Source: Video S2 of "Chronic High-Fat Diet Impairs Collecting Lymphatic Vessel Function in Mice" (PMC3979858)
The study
The authors feed male mice normal chow or a high-fat diet (60% of calories from fat) from 4 weeks of age, then use near-infrared fluorescence imaging in living, anaesthetised animals to study the collecting lymphatic vessels of the hind leg.

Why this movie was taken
It shows an FVB mouse after 17 weeks of high-fat diet; a companion movie shows a chow-fed mouse. The tracer P20D680 (5 µL of 25 µM), which is taken up specifically by lymphatic vessels, was injected into the skin of the back of the foot. The view is of the afferent collecting lymphatic vessels that drain into the popliteal lymph node. Single greyscale panel, stereomicroscope, Cy5 filter set; brighter means more tracer signal. Nothing in the frames is labelled except the clock and scale bar. One frame per second, 179 frames, printed clock from 0 to about 2 min 58 s; playback is 10x normal speed. Scale bar 2000 µm.

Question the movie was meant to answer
How does the tracer signal in the collecting lymphatic vessels behave over time in a mouse on this diet?

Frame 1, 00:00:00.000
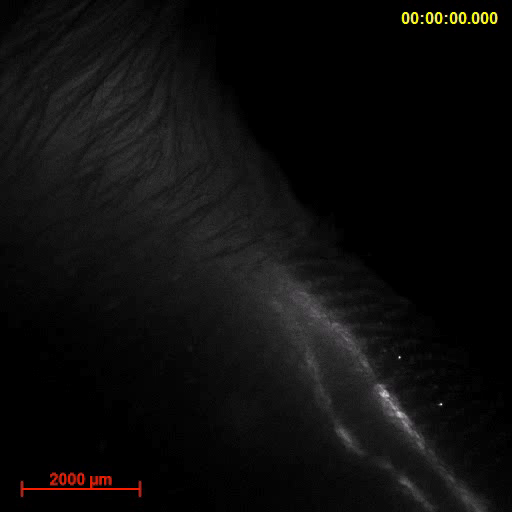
Two afferent collecting lymphatic vessels are carrying P20D680-labelled lymph from the foot skin toward the popliteal node, probably behind the knee where their signals converge and blur as the vessels run deeper. Initial lymphatics in the skin take up fluid and tracer, then pass them to collectors like these. Each collector is a chain of lymphangions, short chambers separated by one-way valves and wrapped in lymphatic muscle. In healthy collectors, stretch and muscle pacemaking trigger contractions several times a minute; each squeezes lymph past the next valve, and the chamber then refills. Because the tracer stays largely in the lymph, local signal reports roughly how much labelled lymph a segment holds, so pumping should appear as brightening and dimming or as travelling packets. The experiment asks whether this rhythm, its strength and its coordination persist after 17 weeks of high-fat diet.

At this moment both vessels contain tracer, but unevenly: the outer one has a bright stretch about 1 mm long that ends abruptly on its nodal side, and the inner one has shorter bright stretches between dim ones. These are probably filled lymphangions, the abrupt end perhaps a valve, although overlying hair and tissue depth also alter brightness. One frame cannot show whether either vessel is contracting.

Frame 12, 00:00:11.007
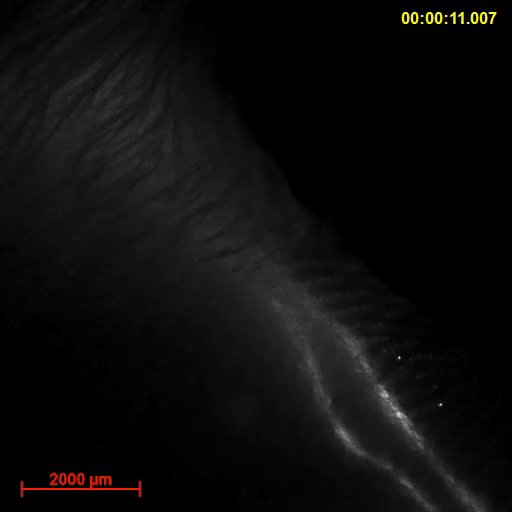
For about nine seconds the two collectors held their labelled lymph almost unchanged; then, within roughly two seconds, lymph was redistributed in both. In the inner vessel the foot-side stretch and the gap ahead of it brighten first, at 10 s; a second later that stretch fades while the bend peaks and the vessel nearer the node starts to fill. In the outer vessel the order is reversed: the segments nearest the node dim from 10 s, and the bright stretch about 2 mm behind them starts to lose signal a second later. Bright specks on the nearby skin stayed in place and the two vessels changed in opposite directions, so leg movement or a change in illumination is an unlikely cause.

The inner vessel is therefore passing a packet from foot to node, probably driven by lymphatic muscle contracting behind it. In the outer vessel contraction probably began near the node and is spreading footward, although the nodal segments could simply have drained first. In isolated rat collectors contraction waves run in either direction, and valves rather than wave direction set the flow (wave direction: PMC12148206). After this diet the vessels can still move lymph in bursts, but one event gives no rate or strength.

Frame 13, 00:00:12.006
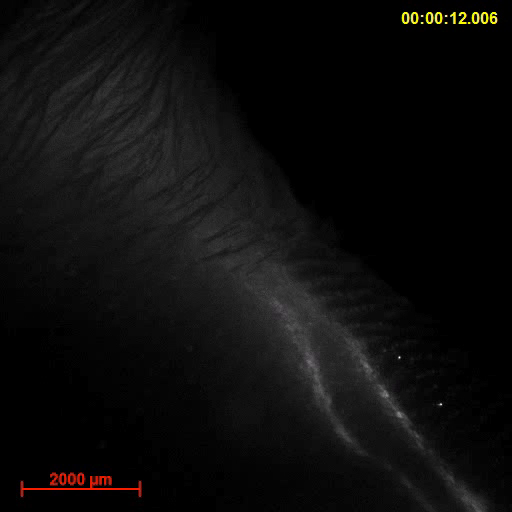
The inner collector continues to pass its load toward the node. Within one second its foot-side segments lose about half their signal, the bright stretch at its bend dims too, and the segments 1–2 mm closer to the node brighten. Emptying behind and filling ahead is what a lymph packet crossing several lymphangions should look like. Lymphatic muscle probably contracts in sequence from the foot side, while valves close behind the packet to limit backflow, though the muscle and valves themselves are not visible.

The outer collector's emptying has now reached its bright middle stretch, a second after the segments nearest the node began to dim; that stretch loses over a third of its signal and its apparent width falls from about 180 to 145 µm, while its most foot-side visible part stays filled. The narrowing fits wall contraction, but less tracer alone would also make the vessel look thinner. The footward order fits a contraction that started nearer the node. Opposite changes along the inner vessel strengthen the case for lymph transport over an illumination change. Transport toward the node therefore persists on this diet, but pulse frequency and strength remain unknown.

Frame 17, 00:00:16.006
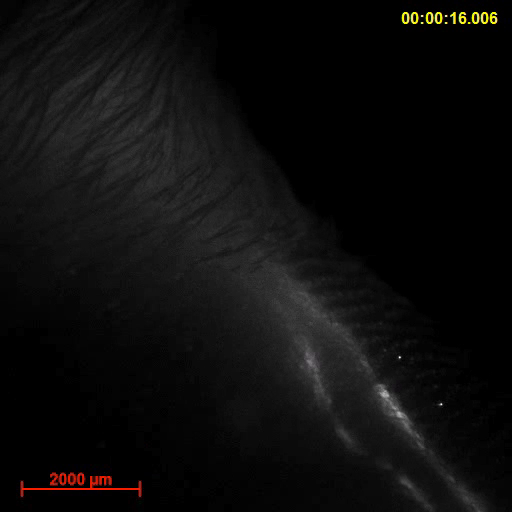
Both collectors are now in the refilling phase that follows the pulse, as relaxed lymphangions take in lymph from the foot side. In the outer vessel, the emptied middle stretch brightens and widens step by step over four seconds, while the segment on its foot side dims, suggesting that this segment supplies the refill. Filling stops sharply at the same nodal edge seen at the start, with the vessel beyond it growing dimmer. A fixed boundary that reappears after emptying strengthens the case for a closed valve there, though a local change in overlying tissue could also sharpen the edge.

The inner vessel clears its load near the node, most clearly in the last second, and separates again into filled stretches with dim gaps. Its most foot-side visible stretch refills, so new labelled lymph is arriving.

Ejection took one to two seconds and refilling about four, as expected of fast contraction and slower relaxation. These vessels therefore complete a pump-like cycle on this diet; its rate needs a second pulse.

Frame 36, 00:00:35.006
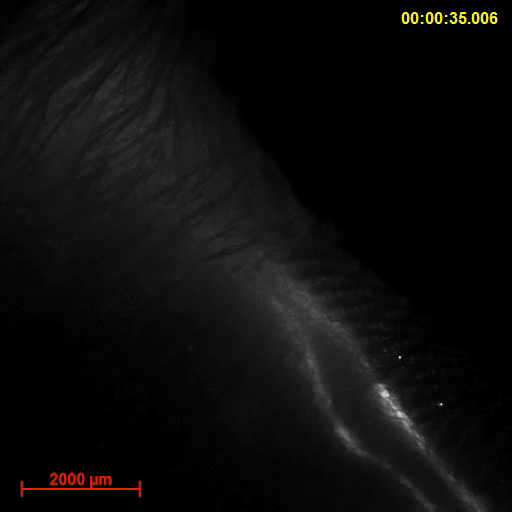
The inner collector has started a second pulse after a long pause, giving a first estimate of its rhythm. It first finished clearing the previous load: by about 19 s the bright stretch near the node had faded while the vessel just beyond it gained signal. Its lymphangions then held a nearly steady, beaded pattern until about 32 s. By 35 s lymph fills the bend and the dim gaps on either side, while the foot-side stretch loses its bright peak, so that segment has probably contracted and ejected forward.

This repeats the filling at 11 s, about 24 seconds earlier, suggesting roughly two to three pulses per minute, though one interval cannot establish regularity, and anaesthesia as well as diet could slow the pacemaking.

The outer collector stays filled up to its sharp nodal edge and has not emptied again. The two vessels therefore probably have separate pacemakers, unless the outer one is simply lagging by a few seconds.

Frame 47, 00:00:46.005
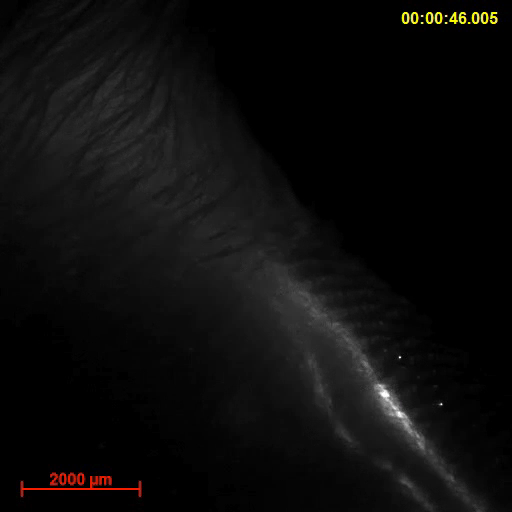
The outer collector is now pushing lymph past the point where it had been held. Its most foot-side visible part swells at 45 s and then loses about a third of its signal at 46 s; the bright stretch ahead brightens by about 30% instead of emptying, and beyond the sharp nodal edge more than 1 mm of vessel brightens toward the node. Foot-side lymphangions have therefore probably contracted and driven lymph into and through the held stretch, with the suspected valve opening; the valve itself is not visible.

The inner collector had already passed its second pulse: its bend dimmed by about 37 s and the gaps returned by about 40 s, but the packet stayed parked near the node for nine seconds. At 45–46 s those nodal segments lose about a quarter of their signal, so they probably eject what the second pulse delivered. Skin and hair there stay in place, so movement does not explain it.

The vessels changed together near 11 s, but the outer one's pulse now comes about 11 s after the inner one's, which favours loosely coupled or separate pacing over a fixed lag.

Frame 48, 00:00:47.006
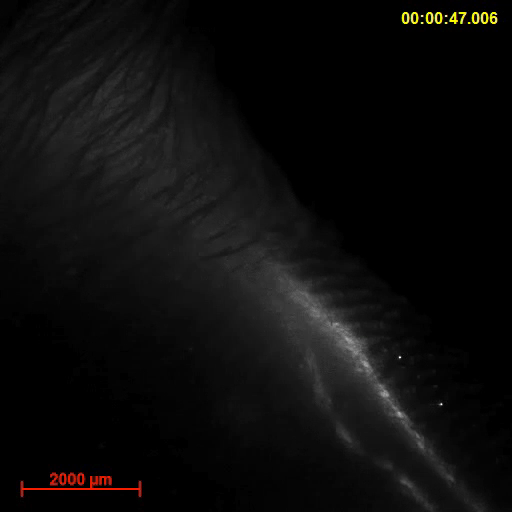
The outer collector's held lymphangions now eject their load toward the node, completing the pulse that began with filling at 44–46 s. In one second the bright stretch behind the sharp edge loses over 40% of its signal and its apparent width falls from about 185 to 155 µm, while about 2 mm of vessel beyond it brightens and looks broader. Lymphatic muscle around that stretch has probably contracted, with outflow now exceeding refill. The sharp edge has merged into a continuous filled column, which favours a valve that has opened over a fixed shadow from overlying tissue. The wave runs from the foot side forward this time, the reverse of the first outer pulse.

The outer vessel last emptied at about 11–12 s, so this interval is roughly 35 s, against about 24 s between the inner vessel's pulses. That supports separate pacing, though each rests on one interval.

The inner vessel changes little: its bend and nodal part brighten slightly, too weakly to call a third pulse. Hair, skin and specks stay in place within a few micrometres, so the vessel's own contraction, rather than a limb movement, most likely moved this lymph.

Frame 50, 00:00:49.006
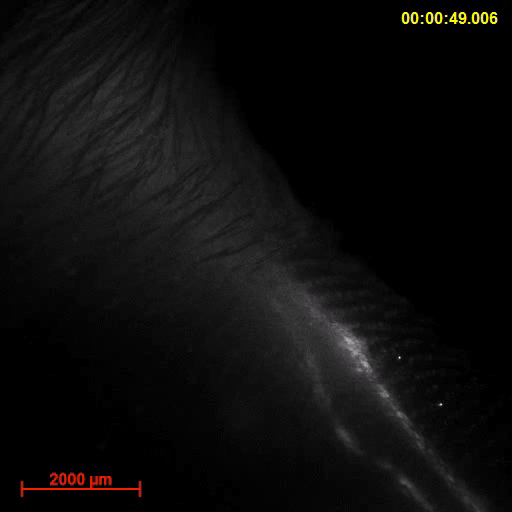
The outer collector's load has moved on by one chamber. The stretch that held it since the start is at its emptiest at 48–49 s, and the lymph now fills about 1 mm of vessel just beyond the old edge, ending on its nodal side at a new boundary roughly 1.2 mm nearer the node. That boundary is probably the next closed valve. Past it the vessel dims over two seconds, so part of the packet has travelled on or deeper. Skin and hair shift by only a few micrometres, too little to explain this.

The load therefore passes from one lymphangion to the next, each probably contracting in turn with valves between them stopping its return. The emptied stretch stays narrow, so its muscle has probably not yet fully relaxed. Behind it the most foot-side visible part begins to brighten, so fresh labelled lymph is arriving for the next refill.

The inner vessel fades slightly toward the node but keeps its beaded pattern, so its faint brightening at 47 s has not become a third pulse.

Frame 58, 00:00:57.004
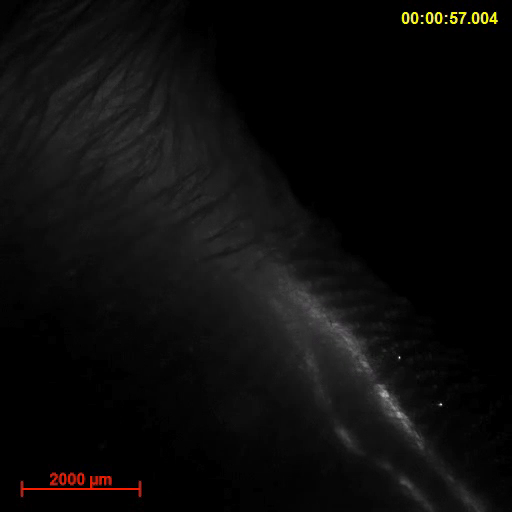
The outer collector completes the relay of its second pulse and settles into a filled pause. Between 49 and 52 s the chamber loaded at 49 s, just beyond the original edge, loses its bright peak but stays well filled, while vessel nearer the node brightens modestly, so part of its lymph has moved forward. Over the same seconds the next chamber on the foot side, emptied by the ejection at 47 s, brightens and widens over about 1 mm, and its filling stops sharply at the same nodal edge as in the opening seconds. That pattern then barely changes from 53 to 57 s, as expected of relaxed lymphangions with load held behind closed valves, though neither muscle nor valve is visible.

Two chambers in series now hold lymph, divided at the old edge. A boundary that returns to the same place after emptying supports a valve there. Refilling took about five seconds, close to the first pulse.

The inner collector stays beaded, with no third pulse 22 s after its second.

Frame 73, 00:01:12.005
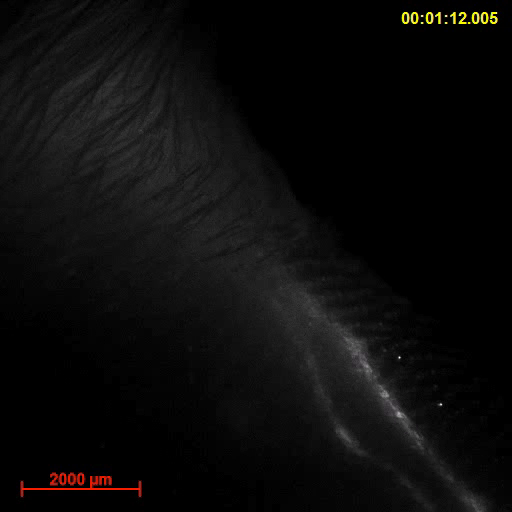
Both collectors are pulsing again, and parts of the inner one began a few seconds earlier. The outer pattern held from 57 to 68 s; the inner one broke first. At 67–69 s the inner vessel's nodal segments dim, then its bend loses nearly half its signal above the surrounding tissue, while its foot-side stretch stays full: a contraction that probably started near the node, spread back to the bend and stopped there. At 72 s the foot-side stretch contracts in its turn and empties, and the bend refills from it.

The outer vessel first takes in lymph at its foot-side end and held chamber (69–71 s). Its nodal segments then dim at 71 s and the chamber dims and thins at 72 s, with signal running across the edge into a bright segment just ahead. As in the first pulse, contraction probably spread footward, while lymph left the chamber through an opened valve toward the node.

The outer intervals are now about 35 and 25 s; the inner foot-side intervals are about 24 and 37 s. Pacing is slow and irregular, and the inner vessel appears to have two pacing sites, one near the node and one toward the foot. Without the chow-fed comparison, diet and anaesthesia cannot be separated.

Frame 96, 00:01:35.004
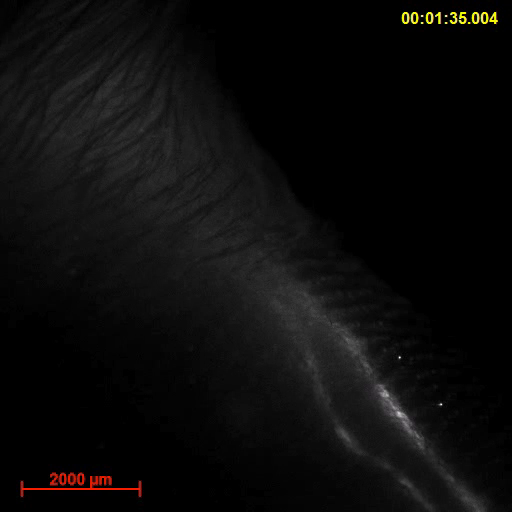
The outer collector refills and waits, while the inner one contracts again near the node. By 76 s the emptied outer chamber is bright and broad behind the same sharp edge and the vessel just beyond has cleared; this four-second refill repeats earlier cycles, and the load then holds until about 94 s.

The inner foot-side stretch refills by 75–76 s. At 87–89 s its nodal segments dim and then its bend loses about half its signal above the surrounding tissue, again without any change in the foot-side stretch. The bend stays low until about 91 s, when new lymph swells the foot-side stretch and passes into the bend by 93 s. This repeats the event at 67–69 s, so the nodal part of the inner vessel is probably pacing itself about every 20 s (45, 67 and 87 s), with the wave failing to spread past the bend.

At 95 s the outer vessel is starting another pulse about 24 s after the last: its nodal segments dim, the segment past the edge brightens and the chamber begins to fade as its foot-side part swells. Pumping is slow but has not stopped.

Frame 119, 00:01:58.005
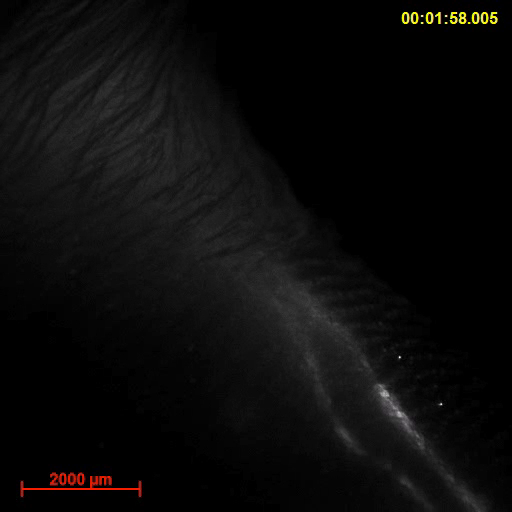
The outer collector completes a fourth pulse at 96–97 s. Its chamber loses over 40% of its signal above the surrounding tissue and its apparent width falls from about 170 to 140 µm; the most foot-side part loses lymph too, the segment just past the edge stays brighter, and the chamber is refilled by 99 s. That is about 24 s after the third pulse. At 109–111 s only the vessel beyond the edge empties: its nodal segments dim first and the segment next to the edge then clears, while the chamber stays full. A contraction starting near the node has probably failed to spread past the edge, leaving that chamber's load in place.

The inner collector's foot-side stretch also empties at 96–97 s, filling the bend and the vessel nearer the node, and again at 109–110 s, about 13 s later; its nodal segments dim at 106–107 s. Its foot-side stretch now takes five or more seconds to refill, against about three after the first pulse, so less lymph may be arriving from the foot.

Both vessels therefore remain active. What varies is how far each contraction spreads as well as when it occurs. By 118 s both are in a filled pause.

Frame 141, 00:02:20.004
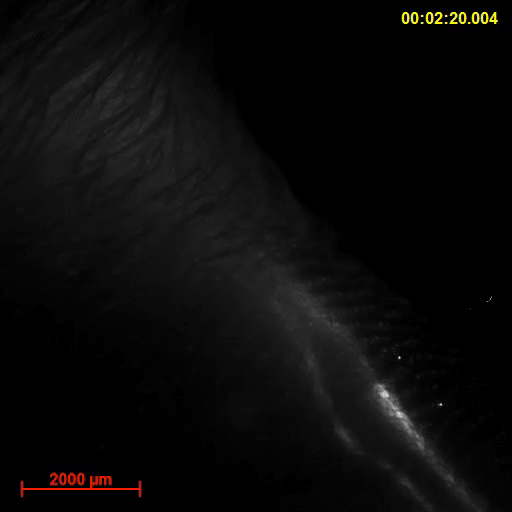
The outer collector's held chamber stays in a filled pause, about 43 s long by 140 s, while the inner collector contracts along its visible length. At 124–126 s the inner nodal segments dim first, then the bend, then the foot-side stretch, each losing a quarter to two thirds of its signal above the surrounding tissue within about two seconds. The order suggests a contraction that began near the node and this time spread past the bend to the foot side, about 16 s after the foot-side stretch last emptied. Refilling is slow: the foot-side stretch needs about nine seconds and the bend about twelve, against about three after the first pulse. Contraction is still strong for the lymph available, so reduced inflow is the likelier limit here.

The outer chamber keeps nearly constant signal until 139 s. At 140 s its most foot-side visible part suddenly loses a third of its signal and the chamber brightens and broadens, without yet emptying across its sharp edge. Foot-side lymphangions have probably contracted and pushed lymph into a chamber whose own muscle stays relaxed. The pause therefore reflects absent contraction of this chamber, with its lymph still in place.

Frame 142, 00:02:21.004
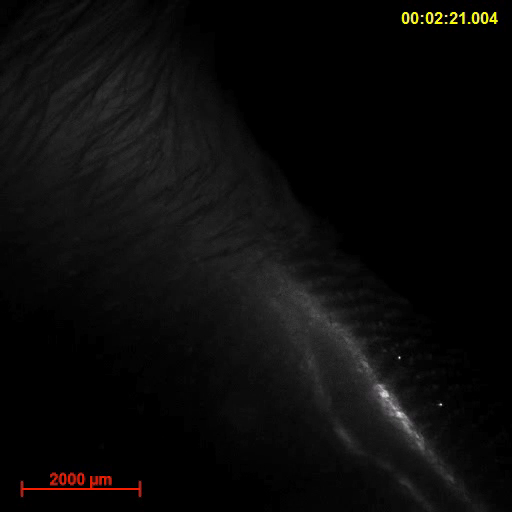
The outer collector breaks its pause by moving lymph through and past the held chamber. Within one second the vessel beyond the sharp nodal edge brightens and broadens for about 2 mm toward the node. The most foot-side visible part has fallen to half its signal in two seconds, while the chamber between is still brighter than before the event. This resembles 46 s: foot-side lymphangions have probably contracted, topping up the chamber as it discharges through an opening valve, though neither muscle nor valve is visible. The skin specks stay in place, so gross leg movement is unlikely, and the foot-side loss, already under way at 140 s, shows a packet advancing in order; the whole image sharpens here, so compression may exaggerate the last step.

The inner collector barely changes apart from a slight haze near the node, so this pulse belongs to the outer vessel alone.

At 46 s the chamber emptied a second after this stage. If it does so now, that will be its first emptying in about 44 s, against earlier gaps of 35, 25 and 24 s: its pumping is irregular, yet still able to restart.

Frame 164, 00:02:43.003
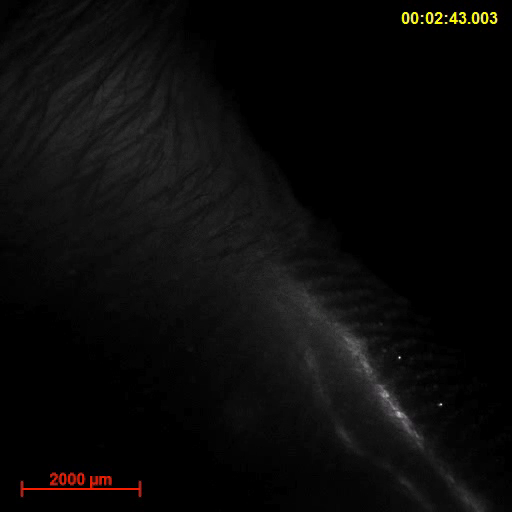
The outer collector is starting to eject its held load. At 162–163 s its segments nearest the node dim first, the segment just past the edge brightens, and the chamber begins to dim and thin. As at 11 and 71 s, contraction probably starts near the node and spreads footward, though emptying is still incomplete.

The chamber did not empty after 141 s: it settled back to its earlier level by 143 s, and the vessel beyond the edge then held its new load for about 20 s. The foot-side contraction therefore filled the next chambers but did not recruit this one. This chamber last emptied at 96–97 s, so its interval is about 67 s, after 35, 25 and 24 s; contractions limited to the nodal side at 110 s and the foot side at 140 s fell within that gap. Spread of contraction, as well as its timing, is therefore unreliable.

The inner collector contracted at 143–145 s, its nodal end, bend and foot-side stretch emptying almost together, about 19 s after the last time. They only partly refill by 163 s, when its nodal segments dim again.

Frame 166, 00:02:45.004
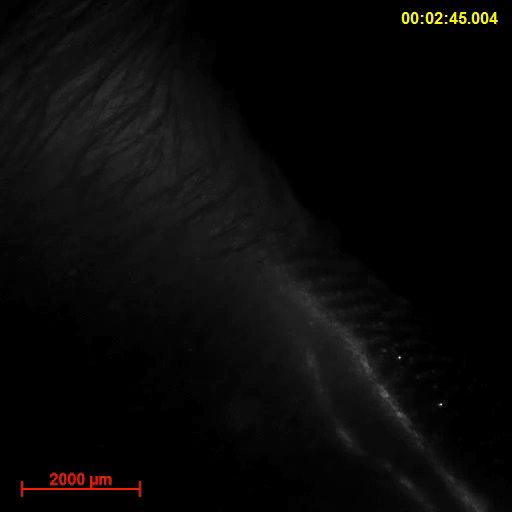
The outer collector completes the strong ejection that was still partial at 163 s. Its chamber dims and thins further over two seconds, to about half its held signal, leaving a narrow column that runs across the former sharp edge. Emptying also reaches about 1 mm of vessel on the foot side of the chamber, so the contraction that began near the node has probably spread through the whole visible middle of the vessel. The lymphatic muscle there is probably still contracted, with the valve ahead not yet holding back a new load. The segment just past the edge dims too, so it is passing on lymph rather than storing it; no distinct packet brightens nearer the node, perhaps because it spreads out or runs deeper. The most foot-side part stays filled, leaving lymph for the next refill, which has not begun.

This full pulse comes about 67 s after the chamber's last one. The vessel can still empty strongly after that gap, which favours faulty pacing or faulty spread of contraction over lost contractile ability.

The inner collector keeps its beaded pattern, with its nodal segments dimmer; its foot-side stretches have not emptied.

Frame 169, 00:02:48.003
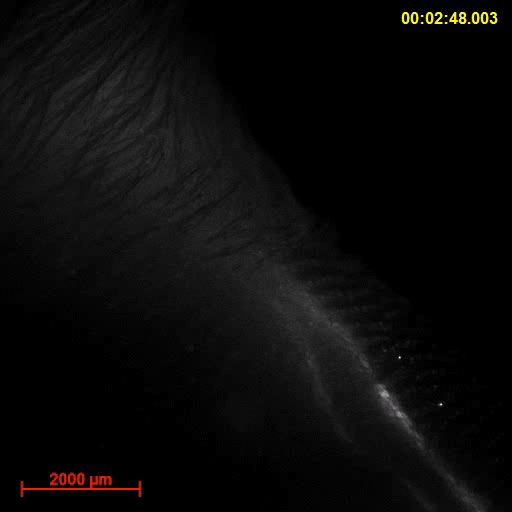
The inner collector contracts from the foot side again, just as the outer one relaxes and refills. At 166 s lymph bridges the gaps around the inner bend. Over the next two seconds the foot-side stretch and then the bend empty, while haze brightens slightly where the vessels converge toward the node. Emptying from the foot side forward fits lymphatic muscle contracting in sequence, moving lymph over 2 mm or more; the bend is left nearly clear. The load was smaller than in the first pulses, because the stretch had not fully refilled since 145 s, but most of it was ejected.

The outer chamber brightens and broadens by 167 s, and its sharp nodal edge returns as the vessel just beyond dims, again suggesting a closed valve and relaxed muscle.

The inner foot-side stretch has now emptied at about 12, 36, 73, 97, 110, 126, 145 and 168 s, 13–37 s apart. The outer chamber emptied close to it at 12, 73, 97 and 165 s but not at the other times. Shared drive such as inflow pressure, nerves or anaesthetic depth is possible, but with this many inner contractions several coincidences could arise by chance.

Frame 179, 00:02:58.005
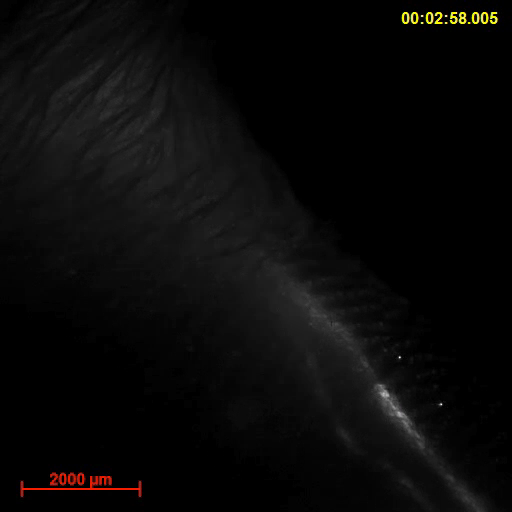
The inner collector relaxes and only partly refills after its contraction, while the outer one has already returned to its filled pause. The inner foot-side stretch regains some labelled lymph from about 170 s, and the bend, left nearly clear at 168 s, brightens a little from about 171 to 175 s; both stay well below their opening levels. At 172–174 s its nodal segments lose another quarter of their signal, probably a further local ejection. Refilling from the foot side, with no sign of backflow, suggests relaxed lymphangions and valves that still hold.

The outer chamber stays bright and broad behind its sharp edge from about 170 s, with no new ejection.

In almost three minutes the outer chamber emptied five times, about 1.7 per minute, and the inner foot-side stretch eight times, about 2.7 per minute, with other contractions limited to part of a vessel. The collectors still pump and refill on this diet, but slowly and irregularly, with contractions that often fail to spread along the whole vessel. Each inner contraction still ejects most of what it holds, so pacing, conduction or inflow is a likelier limit than strength. One anaesthetised mouse cannot show whether diet is the cause.

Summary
Two collecting lymphatic vessels carry P20D680-labelled lymph from the foot toward the popliteal node. Each is probably a chain of lymphangions whose muscle contracts and whose one-way valves hold the load between contractions; tracer movement shows the pumping, but muscle and valves are not visible. The outer vessel's main chamber emptied five times, at about 12, 47, 73, 97 and 165 s, usually in one to two seconds with refilling in two to five. Its pauses were about 35, 25, 24 and 67 s. Within the last one, contractions stayed local: only the nodal side emptied at 110 s, and at 140–141 s only the foot side, pushing lymph through the chamber. The inner vessel's foot-side stretch emptied eight times, at about 12, 36, 73, 97, 110, 126, 145 and 168 s, and its nodal part also contracted separately near 45, 67, 87 and 106 s. Waves ran foot to node in some pulses (12, 36 and 168 s inner; 47 s outer) and probably node to foot in others (12, 72 and 164 s outer; 125 s inner). The inner vessel held steadily less lymph and refilled more slowly.

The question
On this diet, tracer signal stays nearly steady for many seconds, broken by irregular pulses of dimming, forward movement and refilling: about 1.7 per minute at the outer chamber and 2.7 at the inner foot-side stretch. The frames at 11–16, 35, 46–49, 72, 96–98 and 163–168 s show the pulses. In the companion chow-fed mouse, the main collector emptied at one site about 18 times in three minutes, roughly 6 per minute, although its second collector was far quieter. The slower rate here therefore agrees in direction with published obese mice, whose hind-leg collectors contracted less than half as often (PMC4726274). The movie answers clearly how signal behaves in this animal. It only partly answers whether diet matters: one mouse per diet, and anaesthetic type alone alters popliteal pumping in rats (PMC13568506). Signal also cannot give pressure or absolute flow.

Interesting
1. The outer chamber stays full for about 67 s while neighbours contract at 110 and 140 s, then empties strongly. Contraction may fail to conduct into it, suggesting weak muscle coupling or excitability more than lost strength. Moderate confidence, since brightness is not wall movement. Test: image muscle calcium along vessels from both diets while stepping the pressure.

2. Waves seem to start from either end, and the inner nodal part emptied about every 18–22 s from 45 to 163 s while the foot side kept different times. Each vessel may have competing pacemakers. Waves that run backward also occur in isolated healthy rat collectors (PMC12148206), so this need not be a diet effect. Moderate confidence, limited by one frame per second. Test: image faster in both diets and count wave directions.

3. The inner vessel's foot-side stretch still ejects most of its signal each time, yet it holds about half its opening signal late on and refills in nine seconds or more instead of three. Its inflow or tracer supply may be falling while the outer vessel dims only slightly; uniform bleaching fits poorly. Low to moderate confidence. Test: inject different tracers at separate foot sites and track both vessels for longer.

